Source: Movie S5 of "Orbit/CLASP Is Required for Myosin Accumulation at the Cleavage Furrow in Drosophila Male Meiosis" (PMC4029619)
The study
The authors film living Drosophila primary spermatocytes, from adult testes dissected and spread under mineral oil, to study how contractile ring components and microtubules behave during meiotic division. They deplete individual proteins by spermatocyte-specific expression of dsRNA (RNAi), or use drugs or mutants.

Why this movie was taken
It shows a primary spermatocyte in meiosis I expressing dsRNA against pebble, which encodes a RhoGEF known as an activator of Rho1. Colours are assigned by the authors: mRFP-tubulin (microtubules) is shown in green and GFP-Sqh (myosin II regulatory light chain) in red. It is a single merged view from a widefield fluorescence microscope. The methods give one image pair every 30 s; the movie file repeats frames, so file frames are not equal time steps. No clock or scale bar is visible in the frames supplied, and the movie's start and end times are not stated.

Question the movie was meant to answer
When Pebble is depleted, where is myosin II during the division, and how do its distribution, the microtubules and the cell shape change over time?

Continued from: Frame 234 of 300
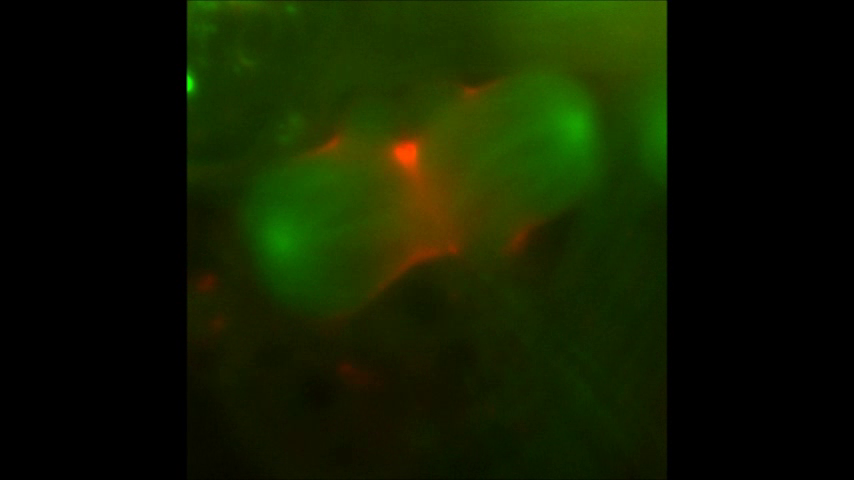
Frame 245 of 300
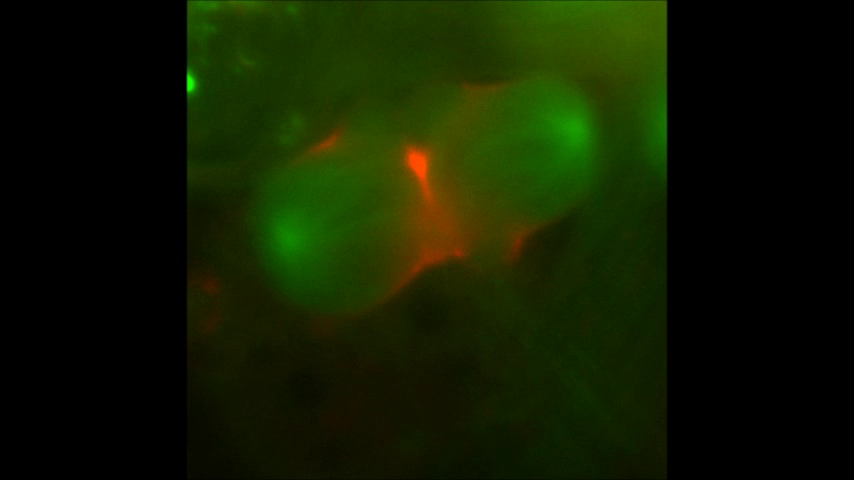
The spermatocyte tightens its equatorial band again, but still mainly from one side. Within a single 30 s step, the Sqh wedge on the scalloped flank moves deeper and stretches into a teardrop whose tail points along the band. Myosin in the band also looks denser, probably because actomyosin is being pulled together along it. The opposite focus drifts outward only a little, so the span shortens by about 8%, and true closure now clearly outpaces the sideways shift I described before.

Near the opposite flank, the band fans out onto a broad stretch of Sqh-lined cortex and draws part of it into an angle. This ring side is therefore poorly confined, as would fit diffuse Rho1 activation with little Pebble. Dimming of Sqh patches outside the cell suggests a focus change that could exaggerate the sharpening.

Off-centre patches persist, though one near a pole flattens. The poles come another 3% closer, so anaphase B is not driving this narrowing.

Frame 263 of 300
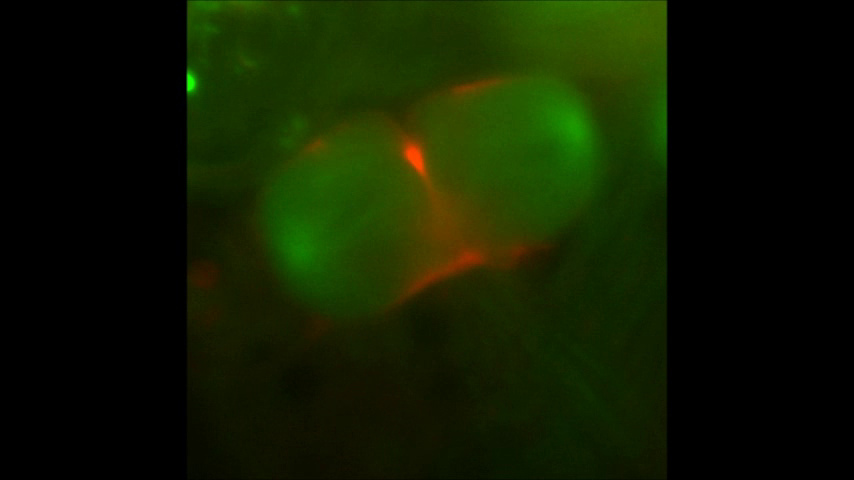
The spermatocyte's two halves are rounding up on the scalloped flank, but the equatorial band has stopped closing and begins to give way. Over two imaging steps, the off-centre dips there flatten: first near one pole, then near the other, where the Sqh patch also weakens. Their remaining Sqh now lies along smooth, convex cortex, so off-ring contractility has probably relaxed and cytoplasm has refilled those hollows. This qualifies my emphasis on persistent off-centre contraction, although refocusing could reveal more of the bulges.

A narrow cleft now leads to the Sqh wedge, yet the wedge slims and slips slightly outward. The opposite focus also shifts outward and toward one pole, widening the span by about a sixth, and the joining band dims. The band is therefore yielding, and on both sides rather than only the weaker one. There, faint Sqh bridges the gap to the once-separate kinked segment, making a broad, shallow contractile edge, as expected if Rho1 activation is poorly confined. The poles draw slightly closer, and no dense tubulin midzone is visible.

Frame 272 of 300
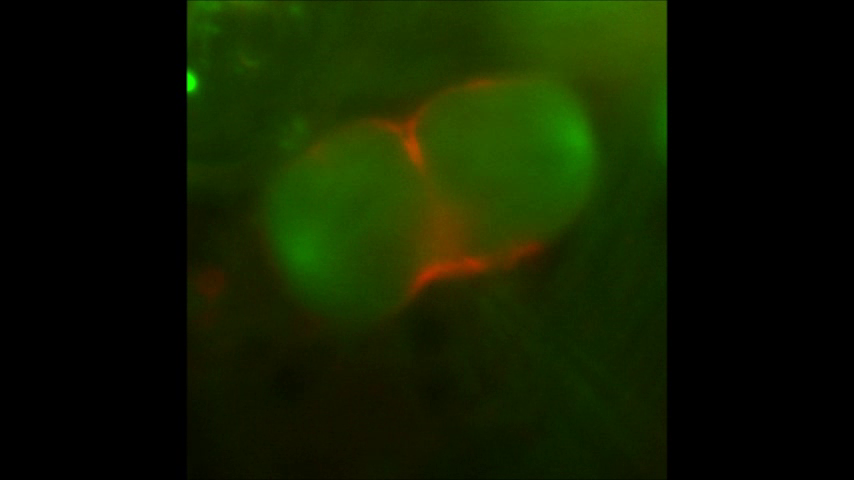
The equatorial band is losing its compact form, and its myosin now spreads along the cortex instead of closing the ring. Within one 30 s step, the Sqh wedge dims by about a third and opens into a Y, with two arms lining the cleft walls and running onto both rounding halves. The densest Sqh now sits farther out along the cleft, and the span across the equator widens by about another sixth, so this furrow is probably starting to regress. The wedge may be disassembling or being pulled apart by tension along the adjoining cortex, although refocusing could also expose the cleft walls.

On the weaker side, the focus flattens into a longer Sqh-lined edge, brighter and more sharply bent toward one half, and the hollow there becomes shallower. The joining stripe fades into a broad haze, which fits poor maintenance of a narrow Rho1 zone when Pebble is low. Off-centre patches on the cleft side weaken further, supporting local relaxation, while the poles draw slightly closer, so the division appears to be failing to hold.

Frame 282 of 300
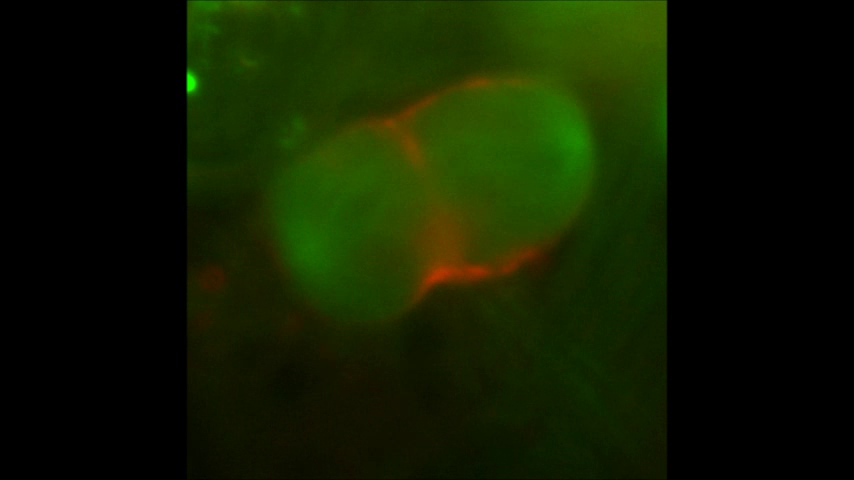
The scalloped-flank furrow is regressing, so the constriction built with little Pebble is not being maintained. Within one 30 s step, the open Y collapses. Its junction shifts outward and toward one pole, and the Sqh-lined arm on the other half straightens, with cytoplasm filling much of the former cleft. The Sqh stem fades but still points inward. It may be ring myosin left behind as the cortex relaxes, although the cleft walls pressing together or a focus shift could look similar.

The other flank keeps its myosin but is yielding too. Its bright Sqh edge moves outward and toward one pole, so its hollow becomes shallower, while the gap to the neighbouring segment fills to make one long, shallow edge. Myosin therefore remains abundant there without drawing the cortex in, which poorly confined Rho1 activation would predict, because tension spread along the side does little to close a ring. The poles draw a further 3% closer and both tubulin foci dim, consistent with the division failing, though complete regression is not yet visible.

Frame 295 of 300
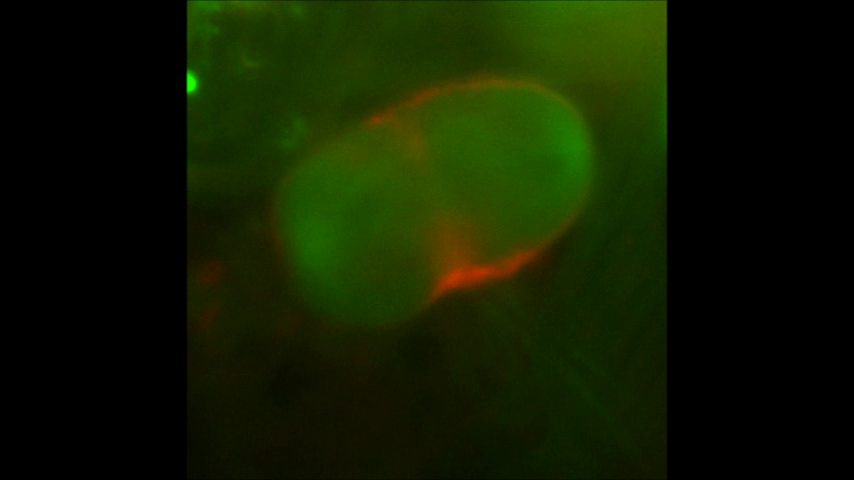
The furrow on the once-scalloped flank has now largely regressed, and the two halves share one continuous cytoplasm in this focal plane. Within one 30 s step, the cortex there smooths into an almost unbroken convex curve, while the inward Sqh stem fades to a faint remnant separated from it. Had the cleft walls merely pressed together, a line should have persisted between the halves, so relaxation with loss of ring myosin is now more likely, although defocus could add to the fading.

On the other flank, Sqh segments fuse into one bright, smoother edge that slips a little farther outward and toward one pole. Myosin therefore remains abundant but lies along the side of one half rather than around the equator, and thin Sqh now also lines more of that half's polar cortex. This fits Rho1 activation too weak or too broad to hold a ring when Pebble is low. In fly neuroblasts, losing midzone-focused Pebble likewise lets myosin spread over the whole cortex and slows the furrow (PMC10238489). The cell shortens slightly as it rounds, consistent with failing cytokinesis, though a shallow hollow remains.

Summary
In a normal spermatocyte, spindle microtubules help Pebble activate Rho1 at the equatorial cortex, and Rho1 then drives actin and myosin II into a contractile ring. The file repeats 31 distinct images; at the stated 30 s each, it spans about 15 minutes. This Pebble-depleted cell kept a bipolar spindle of constant length, without equatorial Sqh, for about 5 minutes (through frame 98). The pole-to-pole bundle then broke up, microtubules converged on one flank and the poles began to separate, probably marking anaphase (108–127). At 7 minutes (137), Sqh spread broadly along both flanks within one image. The cortex then contracted at several places, scalloping the cell (149–180), while the poles moved apart, peaking about 50% above their starting distance (195–217). Sqh condensed into a lopsided equatorial band (195–217), and a bright wedge drove one flank inward until the span between the Sqh foci across the equator had fallen by about 40% (234–245). Within a minute the band loosened and widened on both sides (263–272), and that furrow largely regressed (282–295). Sqh remained along the other flank beside a hollow that was itself becoming shallower, as the poles drew partly back together. Weak, poorly confined Rho1 activation, from residual Pebble or another activator, is the likely cause but was not measured.

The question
The movie answers this partly. With Pebble depleted, myosin II still reaches the cortex, but broadly and unevenly, with off-centre patches (137–180). Its brightest spots on the two flanks soon face each other near the equator, yet the cortex bends in elsewhere too. Myosin forms a transient one-sided equatorial band (205–245), then spreads along the cortex (272–295). Microtubules converge near one flank, but no dense tubulin midzone accompanies ingression in this focal plane. The cell elongates, scallops, narrows, then rounds back towards a single, shallowly notched cell, so cytokinesis appears to fail, although the last hollow has not disappeared. In a control spermatocyte from the same paper, cortical Sqh also first appears as a line along the flank, then condenses within about two to three images into facing equatorial foci without this scalloping. Pebble mutant spermatocytes are reported to build no F-actin ring or furrow (PMC8870657), so residual Pebble could explain the partial furrow here. One cell, one focal plane and an unknown degree of depletion mean the movie cannot show which defects Pebble loss causes, or whether myosin recruitment needs Pebble.

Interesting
1. The Sqh focus that formed where peripheral microtubules met the cortex became the wedge that later ingressed (149–245). Peripheral microtubules might seed contraction when Pebble is low; in other Drosophila cells Pebble gathers, and RhoA is activated, at cortical sites touched by microtubule plus ends (PMC6398982). Confidence is moderate that it is the same focus and low for the cause; test by locally severing these bundles and imaging centralspindlin with a Rho1 sensor.

2. The wedge lost its Sqh as its furrow regressed, while Sqh persisted and joined up on the opposite flank even as that cortex also slipped outward (263–295). One side may lack anchoring, or contact with the neighbouring cell may hold myosin on the other. Alternatively, unfocused Pebble activity may spread myosin, as in neuroblasts lacking midzone-focused Pebble (PMC10238489). The asymmetry is clear in this plane, but its cause is uncertain. Test with confocal stacks, membrane and anillin markers, and isolated cells.

3. The poles drew back together by about a sixth from their peak, beginning while the furrow was still closing (224–295). Weak interpolar microtubules may fail to hold the halves apart, or cortical rounding may push the poles inward; tilt could mimic this. Moderate confidence in the shortening, low in its cause. Test by three-dimensional pole tracking with a midzone marker such as Feo, and laser cuts of the cortex or midzone.

